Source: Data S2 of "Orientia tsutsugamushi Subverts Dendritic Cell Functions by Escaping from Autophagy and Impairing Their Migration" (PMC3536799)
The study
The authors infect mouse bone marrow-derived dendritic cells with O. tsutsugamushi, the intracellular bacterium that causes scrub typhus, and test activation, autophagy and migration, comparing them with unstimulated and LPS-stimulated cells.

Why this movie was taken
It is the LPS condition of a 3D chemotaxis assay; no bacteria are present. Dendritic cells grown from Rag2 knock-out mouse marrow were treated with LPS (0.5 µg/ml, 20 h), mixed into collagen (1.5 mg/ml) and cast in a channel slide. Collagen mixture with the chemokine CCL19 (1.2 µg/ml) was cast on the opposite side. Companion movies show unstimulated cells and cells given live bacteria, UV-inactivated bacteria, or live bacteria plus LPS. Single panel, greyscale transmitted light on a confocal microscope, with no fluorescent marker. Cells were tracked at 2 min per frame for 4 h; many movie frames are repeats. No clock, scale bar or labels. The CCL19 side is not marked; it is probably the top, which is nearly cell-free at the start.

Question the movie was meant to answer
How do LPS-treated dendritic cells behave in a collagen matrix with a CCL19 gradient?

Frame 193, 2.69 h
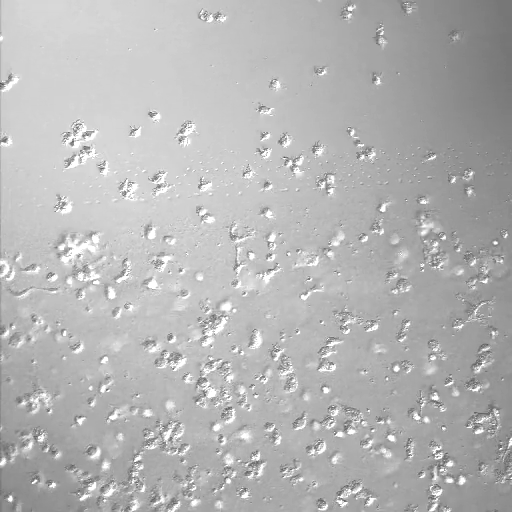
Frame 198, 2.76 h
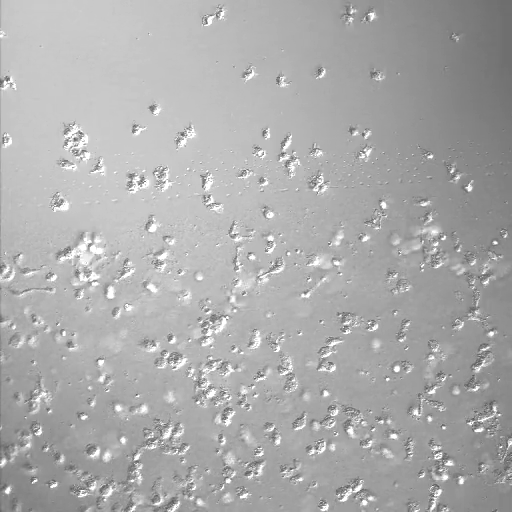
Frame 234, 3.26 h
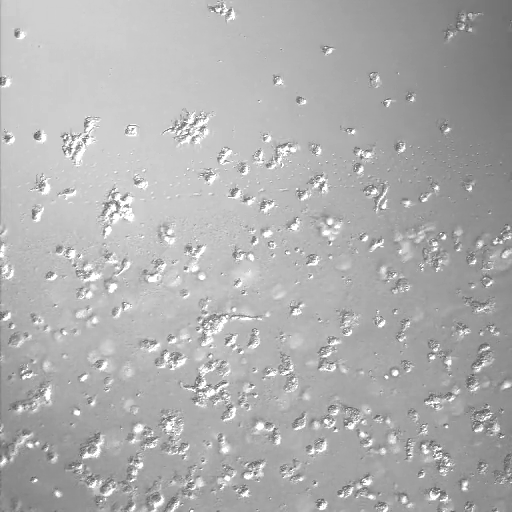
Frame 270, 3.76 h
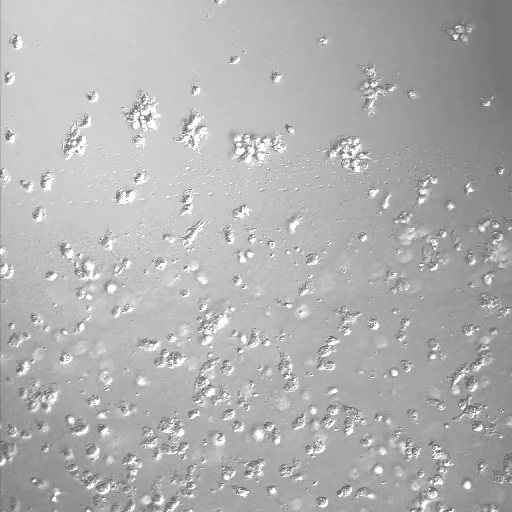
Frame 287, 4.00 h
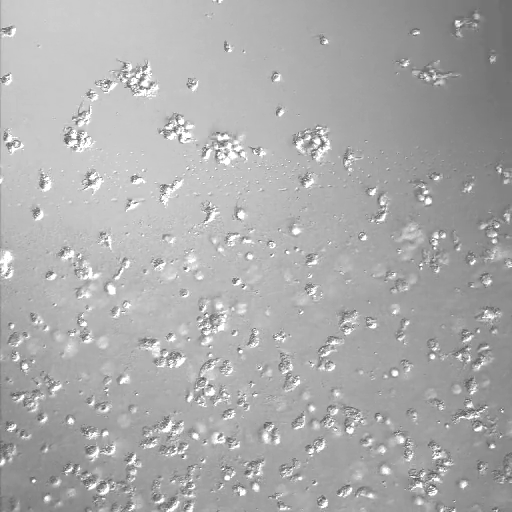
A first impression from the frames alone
Large clusters halt along a shared line just past the interface while single cells go on. Seen: the left column, the former rosette and the two large late clusters arrive at different times but come to rest at nearly the same distance past the band. The left column has held this level since about 2.7 h, the rosette from about 3.26 h, and the two late clusters reach it by 3.76 h. Over the same hours, single cells and two smaller groups went well past this level. Inference: becoming a cluster may change what a cell can follow. The cluster may be too large for the mesh, its members may pull in opposing directions, or its CCR7 may consume CCL19 faster than diffusion supplies it, flattening the local gradient. Exceptions weaken a strict size rule: the spiky cluster kept climbing until 4.00 h, and a small star stalled much nearer the top.

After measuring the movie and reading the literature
No firm stopping line for dendritic cell clusters
Four of six large clumps of dendritic cells in one gel ended at similar heights, but the other two moved past that height, and single cells also stopped at many heights, so there is no firm line that stops clumps.

The reader saw large clusters of LPS-treated dendritic cells halting along one line past the gel interface while single cells went on. A row does exist late in the movie, but only four of six large clusters are in it, and the evidence for a cluster-specific stop is mixed.

There are 120 distinct images, with 1.6 px drift or less. Near 4 h, four clusters sit at y of about 130-152 px, by the edge of the speckled band. The other two do not stay. The rosette, comparable in size to two of the four and larger than the others or close to them, climbs from y 167 to 83. Another group assembles at the line itself, leaves, reaches y 57 and slips back. Two of the four had been at the level for only 15-20 min, and one built up there. An alignment of four in six has a rough chance probability of 0.17.

The size test must be stated both ways. Against my reading, at 2.7-3.2 h the larger objects in this zone advanced less than small ones (6 against 10 tracks, p=0.006; only 3 tracks for the largest class, p=0.033). After 3.2 h, when the row is complete, the difference was not detectable (p=0.46), and pooled over 2-4 h it was p=0.085 or 0.16. Over a wider zone, 98 tracks gave no slope with area, though mild slowing would have been missed. So temporary slowing of groups remains possible; a firm line does not.

Single cells also run, stop abruptly and stay, with 26 halts scattered between y 37 and 229 and no strong peak at the line. Such halts also occur in the movie with live bacteria plus LPS.

I first thought that these parked cells anchor clusters. That failed: the rosette takes in a parked cell and continues, and the other climbing group gathers parked cells and leaves. Two of two climbing clusters contradict it, and the left column was 62 px from any parked object at 2.0-2.5 h. What holds the four clusters is unknown. Mesh size, chemokine consumption, adhesion and gel structure are untested here, beyond the fact that a large cluster can cross.

None of four companion movies shows such a row, and there is no second LPS field. Figure 5 of the paper plots single-cell tracks; clusters and halts are not discussed in the passages read. Work on cluster chemotaxis already treats size-dependent speed. The stop-line claim should be dropped.

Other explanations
1. Real but leaky slowing of groups at this level (adhesion, opposing pulls, or local CCL19 consumption): for, the 2.7-3.2 h difference and the long hold of A and B; against, R and F pass and no difference after 3.2 h; no CCL19, CCR7 or adhesion data; 0.2.
2. Gel structure or gradient change at the band edge that stops any cell: for, all four rest at its edge; against, no halt peak for singles, whose mean advance is 5.9 px/10 min at y 110-160 versus 7.4 below and 7.2 above; collagen not imaged; 0.08.
3. Anchoring by parked cells: for, at 2.0-2.5 h parked objects lay within 1, 13 and 8 px of later B, C and D; against, A was 62 px from any then (its 0 px at 2.9-3.2 h, and to a degree B's, is circular because the group already existed), 33-59% of random points at y 125-155 lie within 12 px of one, and R and F absorb parked cells and go on; 0.05 as a general cause.
4. Strict limit from mesh size: R crosses at up to 1890 px2; 0.02.
5. Loss by focus or depth: single DIC plane, cannot be run.

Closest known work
PMC4930173 (opened, passages), nearest: model in which cluster chemotaxis speed can depend non-monotonically on size; cites Malet-Engra 2015, lymphocyte clusters moving opposite to single cells. Same: clusters versus singles in a gradient; differs: theory, and here size dependence is mixed.
PMC8298094 (opened, passages): neutrophil swarms gather on a halted, rounded pioneer. Same: halted cell before a group; differs: wounds, released contents, and here groups can absorb a parked cell and move on.
PMC9395945 (opened, passages): mouse dendritic cells stop within seconds when a CCL19 gradient is removed; differs: imposed removal, single cells.
PMC9234131 (opened, passages): CCL19 forms exponential-like gradients in collagen chambers; no cluster result in the passages read.
PMC4063950 (abstract only): chemokine effects on LFA-1 adhesion of mature dendritic cells.
Left as new: only a description of scattered single-cell halts and of groups absorbing parked cells, in one field; I did not find it in print in a limited search.

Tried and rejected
Anchoring by parked cells: my own first explanation, tested in a check and rejected as a general cause. Automated overlap-following backwards in time swaps identity when clusters touch (before about frame 258), so earlier paths were read by eye. Phase correlation in the upper window of S5 failed; the lower gave drift below 1 px. A first cross-movie count with an automatic front was unusable for S3-S5 and was replaced by fixed limits. Tracks exclude merges and splits. Pixel scale unknown. Tests that cannot be run: labelled CCL19, CCR7-deficient cells, collagen imaging, a second LPS field.

